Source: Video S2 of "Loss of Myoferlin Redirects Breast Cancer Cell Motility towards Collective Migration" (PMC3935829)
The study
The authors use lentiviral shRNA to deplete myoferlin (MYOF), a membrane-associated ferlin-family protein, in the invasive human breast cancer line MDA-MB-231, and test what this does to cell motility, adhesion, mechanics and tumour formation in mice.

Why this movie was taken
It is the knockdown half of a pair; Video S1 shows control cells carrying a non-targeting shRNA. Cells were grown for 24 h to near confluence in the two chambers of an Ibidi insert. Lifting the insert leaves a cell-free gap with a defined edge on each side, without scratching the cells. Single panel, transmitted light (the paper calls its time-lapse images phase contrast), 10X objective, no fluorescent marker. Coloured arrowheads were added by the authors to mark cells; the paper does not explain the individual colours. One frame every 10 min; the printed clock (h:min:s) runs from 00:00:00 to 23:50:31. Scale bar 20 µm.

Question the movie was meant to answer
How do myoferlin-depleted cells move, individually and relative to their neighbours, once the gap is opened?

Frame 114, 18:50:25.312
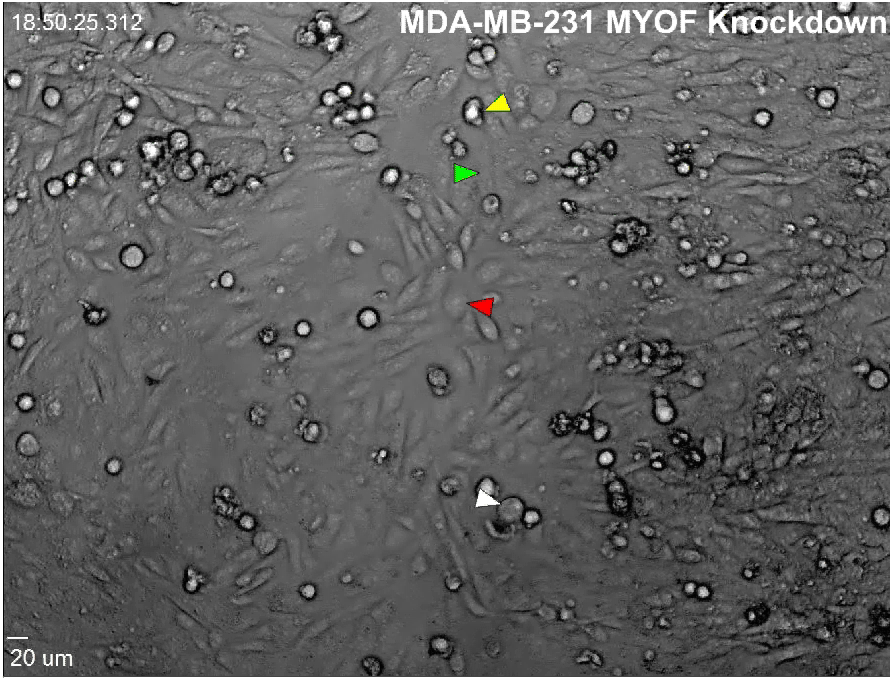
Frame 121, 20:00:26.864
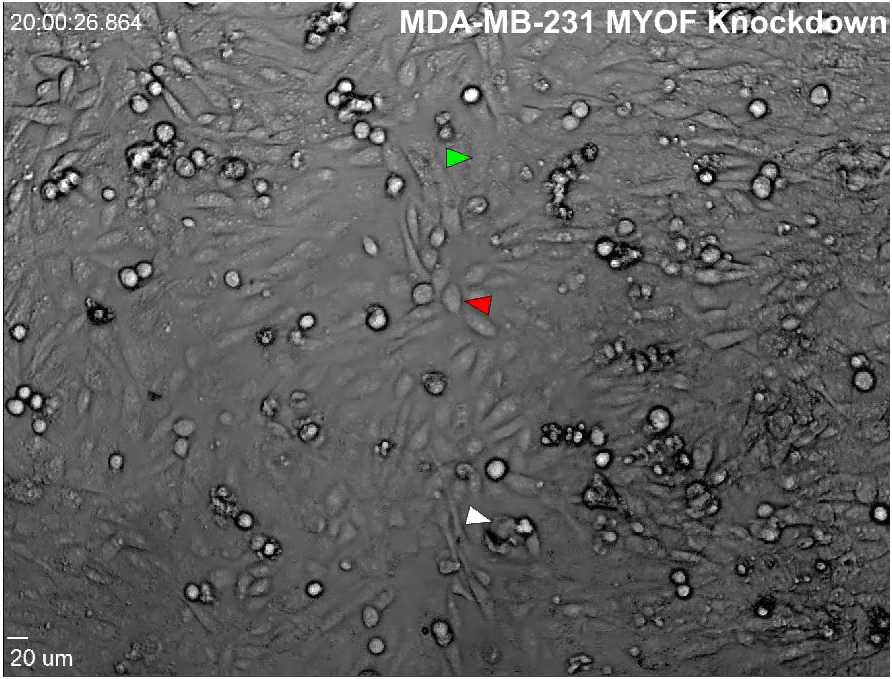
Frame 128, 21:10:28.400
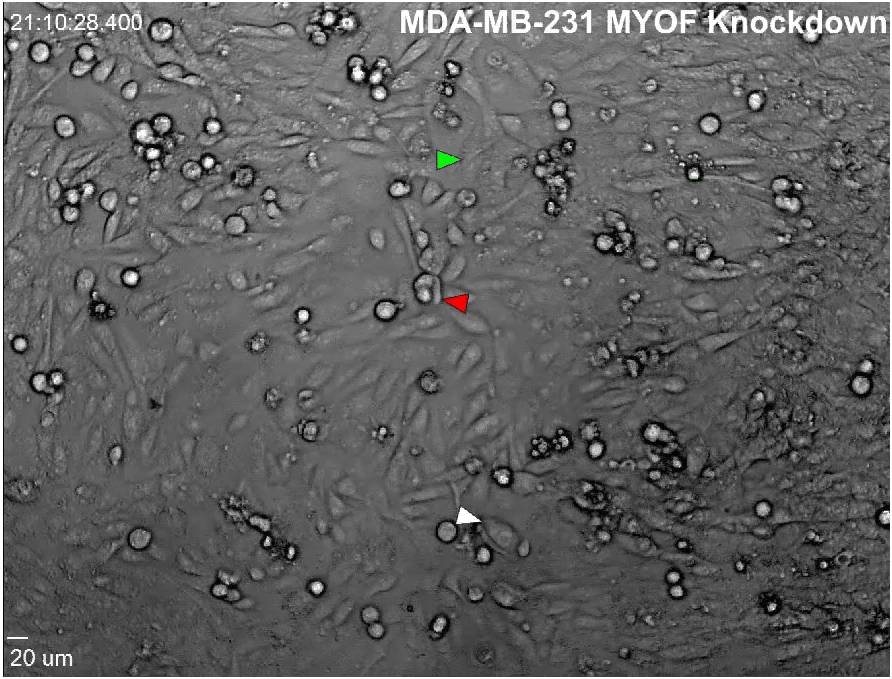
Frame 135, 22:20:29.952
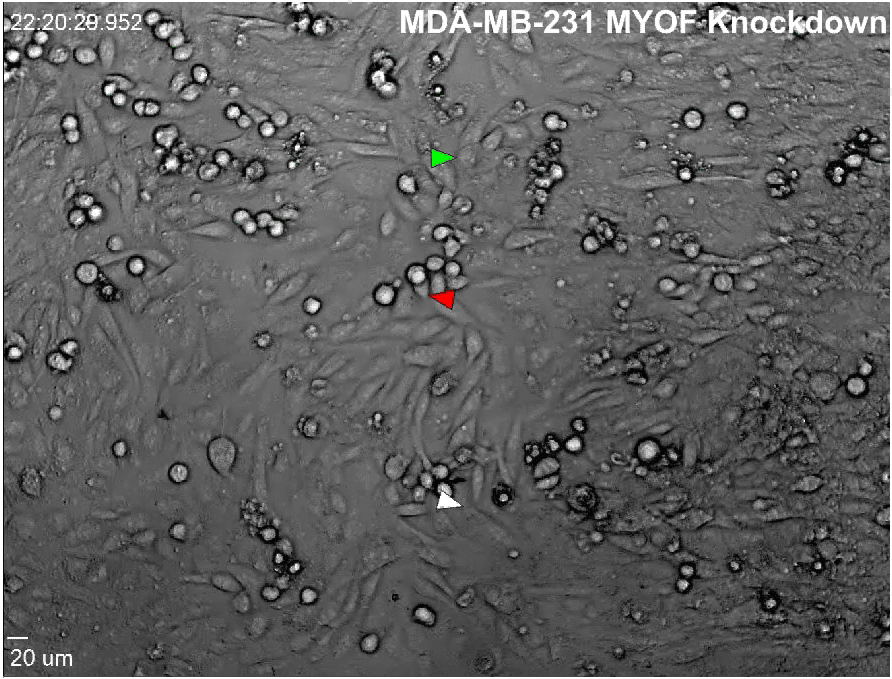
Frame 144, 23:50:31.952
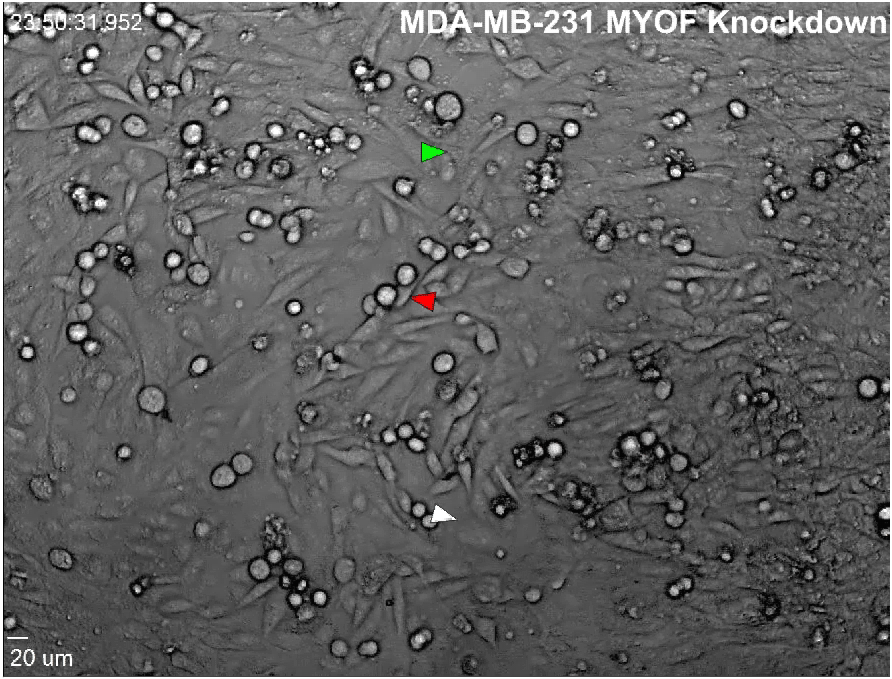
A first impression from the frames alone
After the sheets meet, the whole seam shifts toward the left sheet. Seen: from about 20:00 to 23:50 all three remaining marked cells move the same way across the strip, into former left-sheet territory. The lower left leader backs up by roughly 50 µm in total, while the two right-sheet cells keep moving in their original direction by about 20–35 µm (by eye from arrowheads). A rounded cluster behind the left front moves the opposite way, toward the seam, so whole-field drift is an unlikely cause. A dark cluster behind the right front appears to move with the seam. The notes read the leader's retreat as one cell's response to contact; the shared direction suggests the boundary itself is moving. Known: when two cell populations collide, the denser or more strongly pushing one can displace the boundary. Inference: the right sheet began more crowded and may push the left sheet back. The lower right cell's identity is uncertain after about 19:20, which weakens one of the three tracks.

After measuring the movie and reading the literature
Merged cell sheets: meeting line creeps leftward
In one movie, after two sheets of myoferlin-depleted breast cancer cells met, the right sheet kept advancing and most of the meeting line was carried roughly 15–30 µm into the left sheet over four to six hours; why is untested.

Two sheets of myoferlin-depleted MDA-MB-231 cells advance into a gap and largely meet by about 17-18 h. The first reader saw the three cells still marked all move left afterwards and proposed that the whole seam shifts, pushed by a more crowded right sheet.

The claims that fail come first. The whole seam does not move: 12 of 17 heights shift left by more than 2 px/h, three are near still and two go right. The left sheet is not pushed back as a body: beyond roughly 50-100 µm its cells still move toward the seam. A density cause could not be shown: heights with a larger right-left texture contrast did not shift more (Spearman 0.04 and 0.18), and cells could not be counted directly.

The shift itself is real. The red-marked left leader retreats about 60 µm and the green right cell continues about 31 µm. Velocimetry that ignores arrowheads shows the central strip going from +4.8 to between -3 and -5 px/h (1 px is about 1 µm), while the left sheet keeps moving right and the right sheet left. Virtual tracers from the seam end a median 30 µm left from frame 108, or 19 µm from frame 121, at 18 of 20 starting heights. Unmarked features at x 450-525 are 87-90% leftward (n=21, 15), but those just left are split (54-67%).

Drift is an unlikely cause. Gap debris stayed within about 1 px to frame 90, the sheets move oppositely, and parts of the seam do not shift. No clean static object survives late, so a few micrometres remain possible; subtracting the worst field-mean drift leaves 13 of 17 heights leftward.

Both sheets approached at about 11 µm/h; then the left slowed to 3.3 while the right held 7.0. The right sheet appears more crowded, with 1.4 times the left texture at the start and 1.9 times at contact. Unequal crowding is therefore the leading explanation at about even odds, with local contact responses of the left margin next and slipping of right cells among left ones not excluded.

The control has no definable seam (0 of 1 comparable), and there is no second knockdown movie. The parts of the source paper read, Figures 2, 3 and S1 do not report post-contact boundary motion. Denser MDCK sheets are already known to displace less dense identical ones (PMC9276766). This is a modest, unreplicated case of a known behaviour; only the cell type is new. Labelled sheets at set densities, in control and depleted cells, would test the cause.

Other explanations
1) Stage drift. Against: opposite motion of the two sides, non-shifting stretches, debris stable to frame 90, small global shifts. For: no static reference late, field mean up to -1.3 px/h. About 0.03 as main cause.
2) Local contact responses at the left margin (slowing, rounding, turning) with right cells filling in. For: only a narrow left strip reverses, features at x 375-450 split 54-67% leftward, rounded cells gather at the red-marked seam, the shift is patchy and does not follow local texture contrast. Against: right flow is sheet-wide and sustained. About 0.3.
3) Right cells slipping between or over left cells. Cannot be excluded without labels. Against: the left-origin marked leader is carried left. About 0.1.
4) Sheet width or other off-field asymmetry; size mismatch also moves boundaries in PMC9276766. Not testable in this field; about 0.07.

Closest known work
PMC9276766 (Nat Commun 2022; opened, passages read): in collisions of genetically identical MDCK sheets, denser or wider tissue displaces the other; motion is sustained 15-20 h, follows the density gradient and is reduced by blebbistatin. Same: homotypic sheets, boundary moves toward the apparently less dense side. Different: labelled tissues, measured density and replicates there; here one unlabelled movie, density by proxy, no row-level density relation. It also cites Ras-mismatched collisions. Left as new: only the cell type (myoferlin-depleted MDA-MB-231).
PMC7757824 (search result only, not opened): simulated collision of two different monolayers.

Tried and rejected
Uniform stage drift; the shift being only arrowhead placement (velocimetry and unmarked features agree); unequal approach speed just before contact (+11.3 against -10.9 px/h); a row-by-row link between texture contrast and seam shift (none found); a matching seam in the control (undefined); debris as late static reference (jostled after about frame 95); counting nuclei (not resolvable).

